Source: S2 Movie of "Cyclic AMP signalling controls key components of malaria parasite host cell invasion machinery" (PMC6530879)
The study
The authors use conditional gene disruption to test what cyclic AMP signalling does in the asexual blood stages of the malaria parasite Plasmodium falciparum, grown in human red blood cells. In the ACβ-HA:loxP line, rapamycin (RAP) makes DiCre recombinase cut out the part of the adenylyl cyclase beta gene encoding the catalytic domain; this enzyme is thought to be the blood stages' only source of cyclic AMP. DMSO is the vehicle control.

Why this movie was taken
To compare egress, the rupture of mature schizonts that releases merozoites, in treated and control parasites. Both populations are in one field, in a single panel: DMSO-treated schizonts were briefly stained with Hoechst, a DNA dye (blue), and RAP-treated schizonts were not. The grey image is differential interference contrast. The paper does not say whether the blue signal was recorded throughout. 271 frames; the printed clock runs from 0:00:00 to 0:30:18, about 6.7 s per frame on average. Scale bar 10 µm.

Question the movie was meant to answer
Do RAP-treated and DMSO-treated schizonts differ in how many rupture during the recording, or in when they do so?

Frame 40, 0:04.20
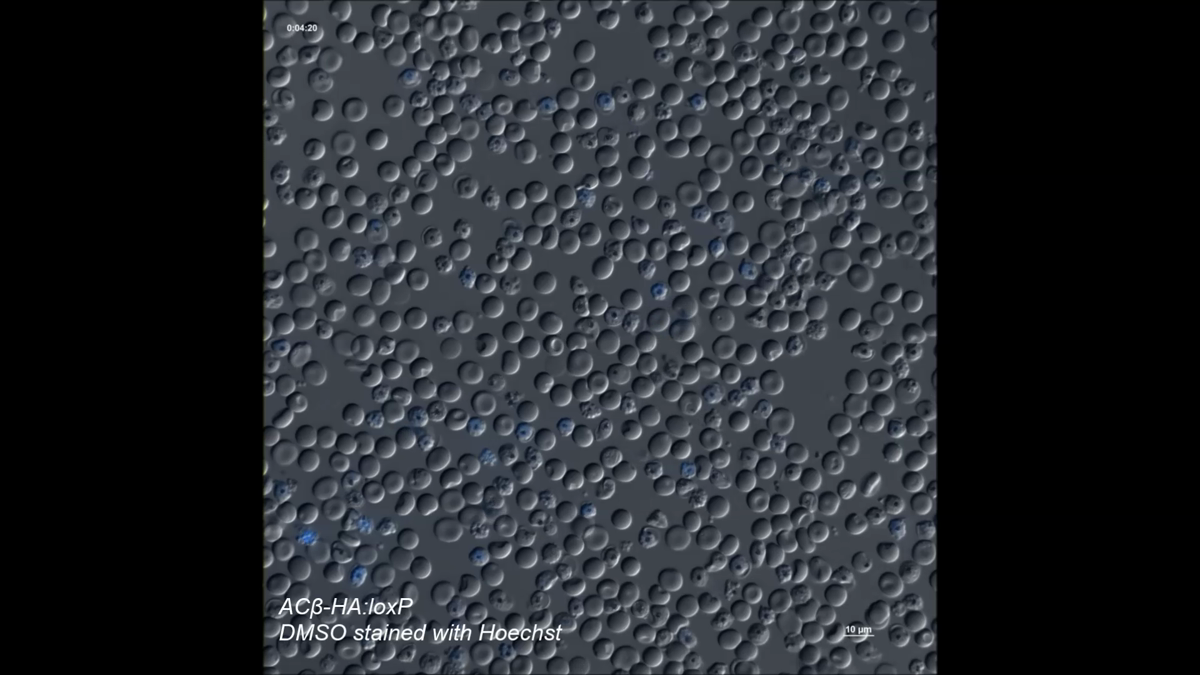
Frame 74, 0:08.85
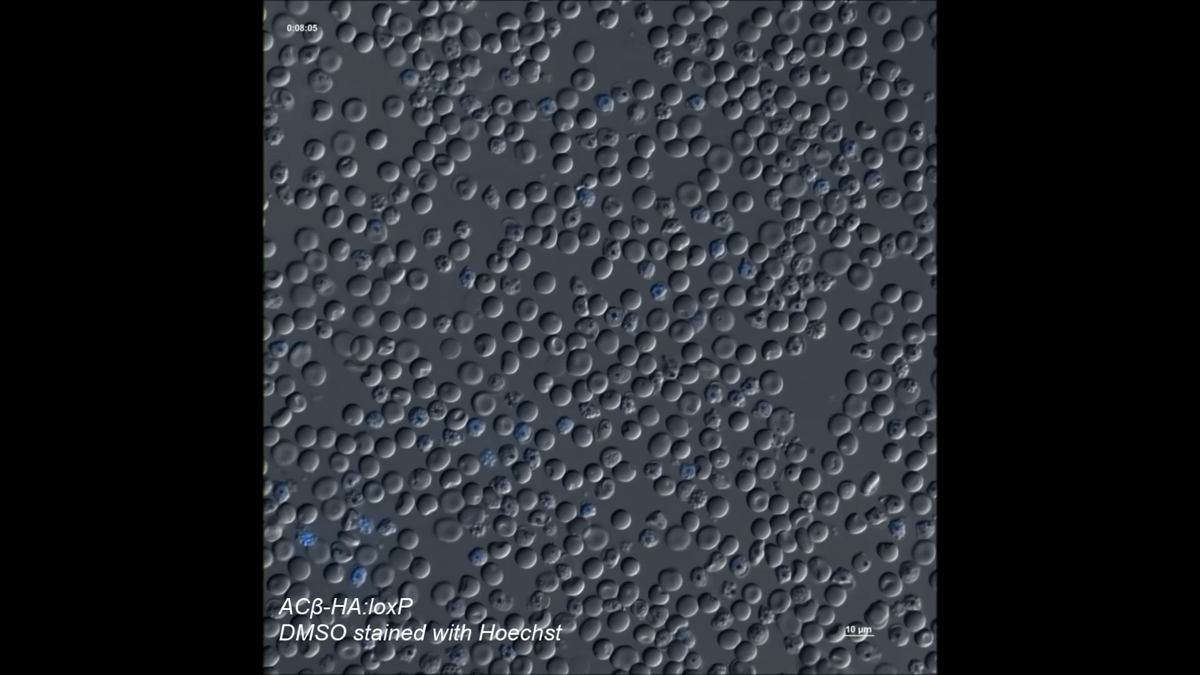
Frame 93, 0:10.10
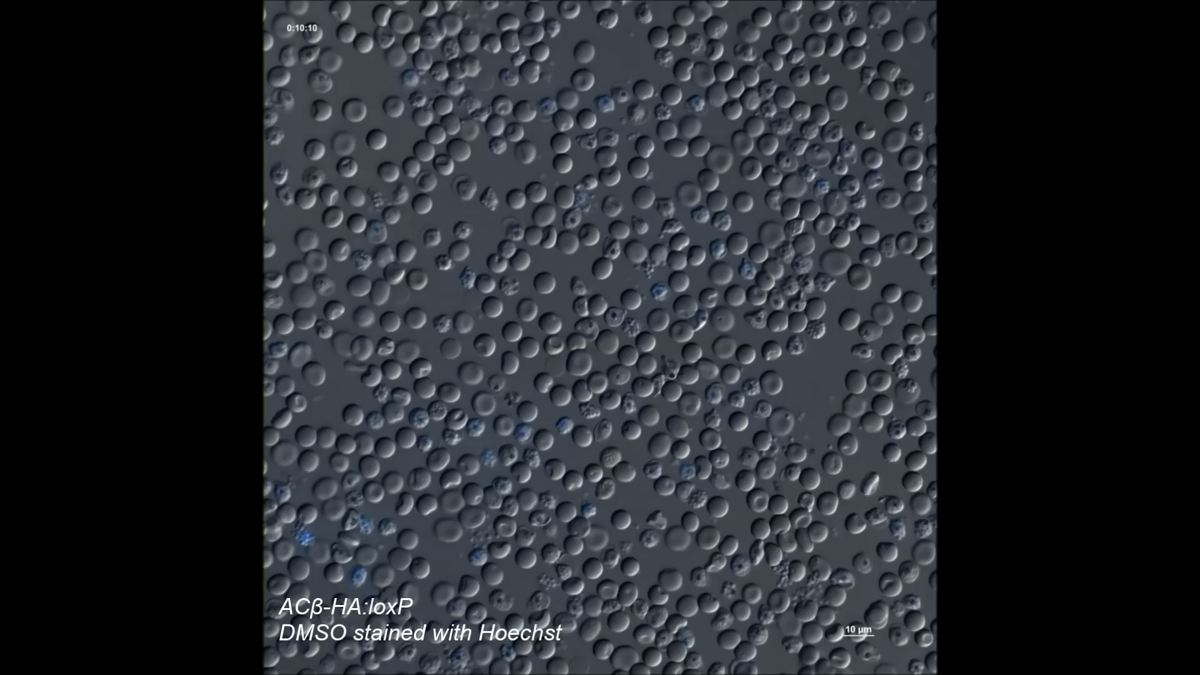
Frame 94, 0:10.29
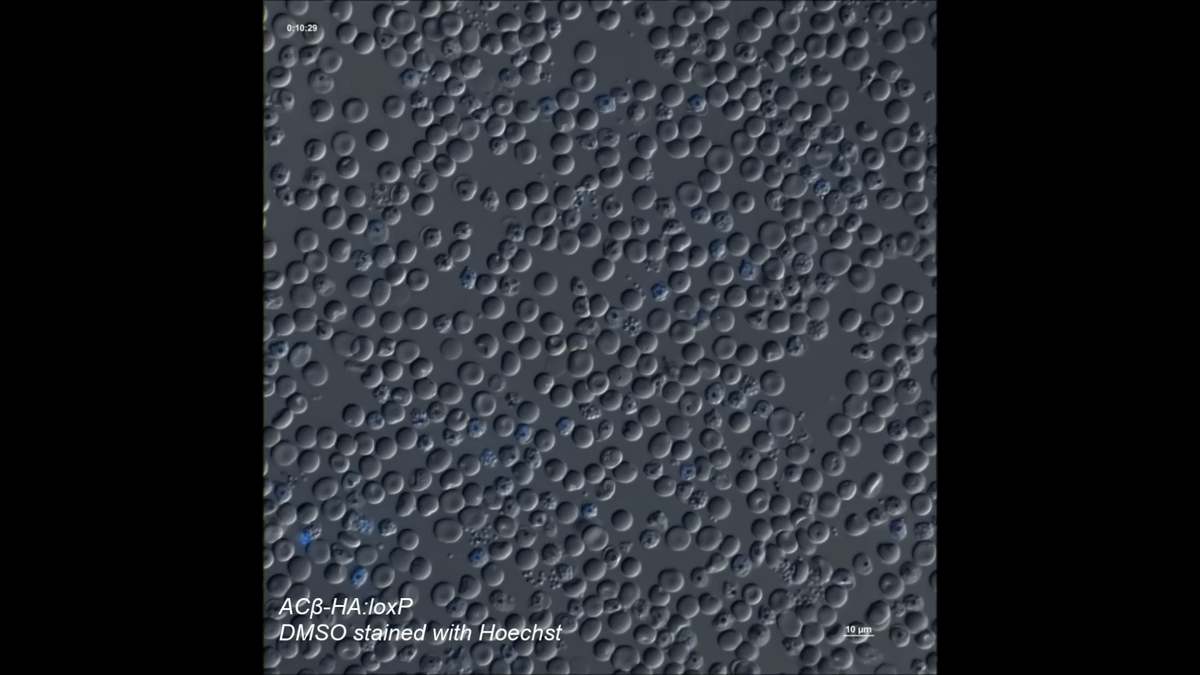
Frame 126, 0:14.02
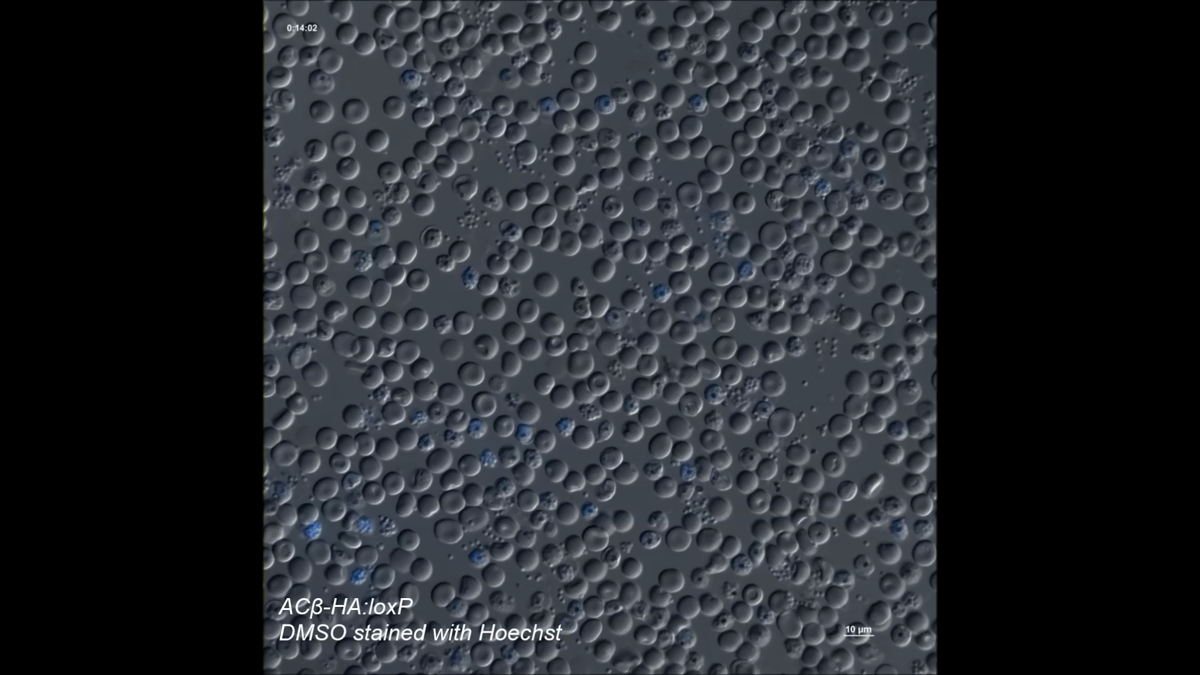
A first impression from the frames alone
The first wave of ruptures is almost all in unstained or barely stained schizonts, about two minutes ahead of the first clear control. Frames: sprays appear from about 7:25 to 7:50, and several more granular schizonts without clear Hoechst open by 10:10. In the same period the only likely control rupture is at about 9:25 to 9:50, although many compact stained controls are in view. Later the two groups overlap and their midpoints are similar, so any difference lies in the leading edge. Established knowledge: in the related parasite Toxoplasma, loss of a PKA catalytic subunit has been reported to cause premature egress, so cyclic AMP could restrain egress. Inference: a small advance in RAP parasites is possible. Hoechst or light slowing the controls, a handling difference between the populations, unequal numbers of mature schizonts or chance could also explain it. The earliest burster had a faint tint, so its assignment is uncertain.

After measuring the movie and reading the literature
First bursts mostly dim-stained; no early release shown
The first malaria-infected cells to burst look barely dyed, but eight of the ten that could be classed carry a measurable dye signal, and their two-minute lead over brightly dyed controls is no longer than chance would give, so this movie does not show that gene-disrupted parasites leave early.

The deciding tests, a dye swap in the ACβ line and a genotype marker for single cells, cannot be run on this movie. What follows concerns one ACβ movie and ten assignable early bursts.

Cyclic AMP could hold a parasite back from leaving its host cell, as PKA does in Toxoplasma. The first reader saw early bursts in unstained or barely stained schizonts, about two minutes before a clear control, and asked whether parasites without ACβ leave early.

The wave is real. Ten assignable schizonts open between frames 68 and 91 (7:25 to 10:00), and one more at the edge. Seven open before the first brightly stained control, cell 175.

The wave is not unstained. Eight of ten, including the earliest, carry blue above neighbouring red cells, a level reached by 1 of 160 red cells, and dark pigment does not explain it. The wave holds 2 of 76 unstained, 7 of 43 dim and 1 of 27 bright cells. A lag like that of the bright cells appears in 15 to 23% of random relabellings. Low cuts put stained cells ahead, in some cases significantly (p=0.02 to 0.10), and high cuts put them behind (p=0.69). I therefore claim a lead for neither group.

Over the whole recording more stained than unstained cells rupture, 88% against 49% or 85% against 65% depending on the cut. Median times among ruptured cells match. Unstained cells may include immature or mis-called ones.

Who the dim cells are is inferred. They rupture like bright cells, and in S1 most unstained cells stay undyed among many bright ones, so weakly stained controls are likelier. Against this, dim cells sit slightly nearer to bright cells (p=0.04), as leaked dye would give.

S1 goes partly against me: its ruptured unstained cells are earlier (median scored frame 101 against 130), with borderline log-rank evidence. Those cells are also RAP-treated, so dye, genotype and handling are confounded. The paper's PKAc videos, with dye on either population, show no timing effect.

The paper answers the question: ACβ-null schizonts rupture less often (p<0.0001) and later (p=0.0045), and release less SERA5 even at 15 minutes. It states that premature egress was not seen. Figs 3, 5 and S2 add no egress timing.

Verdict: a real early wave, mostly dim-stained, with no lead shown. The suggested advance is best explained by a stain threshold and small numbers. Nothing biological is left as new.

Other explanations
1. Dye transfer or glow makes part of the dim class RAP (about 20%; may coexist with the main explanation). For: the proximity difference above; no genotype marker. Against: dim rupture fraction and the S1 stain split above.
2. Dye, light or handling slows the stained population (about 10% as main cause). For: in S1 (214 scored cells, 182 ruptured) ruptured unstained cells have median scored frame 101 against 130 stained (p about 0.001-0.002); log-rank p=0.04 at cut 15 but 0.21 at cut 25; 9/135 against 2/79 by frame 50 (p=0.22). S1 unstained cells are also RAP-treated, so dye and genotype are confounded within that movie; the paper's PKAc videos, with dye on either population, show no timing effect (p=0.64). Against: in S2 stained cells rupture more and ruptured medians match.
3. Real early egress of an ACβ-null subgroup (about 3%). For: cells 253 and 288 are early and unstained, 2/76. Against: no excess of unstained cells in the early tail; Fig 4A-C and S4A Fig show fewer, later RAP ruptures and lower SERA5 release even at 15 min.
4. Unequal maturity or numbers (about 10% as contributor): not tested; schizont maturity at frame 1 was not scored.

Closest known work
Nearest: PMC6530879 (source; opened): same line and assay; delayed and reduced egress, and premature egress explicitly not observed. What remains new is nothing biological, only the caution that the leading edge of S2 depends on the stain cut.
PMC6152992 (opened at selected passages): Toxoplasma PKAc1 depletion gives premature egress; different parasite and gene, opposite direction.
PMC6402698 (opened at selected passages): P. falciparum PDEβ loss raises cAMP and PKA activity; the passage found cites the Toxoplasma early egress.
PMC4608996 (opened at selected passages): same mixed-population Hoechst method; MSP1 mutant delayed 7.5 min.
PMC8183823 (review; seen in search only, not opened).

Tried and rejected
Step-change maps were dominated by settling red cells and the jump at frame 94; used only to look for missed first-wave events (one top-edge burst, unassignable). Texture peaks found red-cell rims, replaced by a phase-like DIC reconstruction. Automated correlation tracking missed or mistimed many ruptures. Bright merozoite clusters present from the start were not counted as ruptures. Pigment darkness as the source of the tint was tested and rejected. A claim that controls lead was considered and not kept: it is significant only at some cuts, and weakens when only ruptured cells are compared.

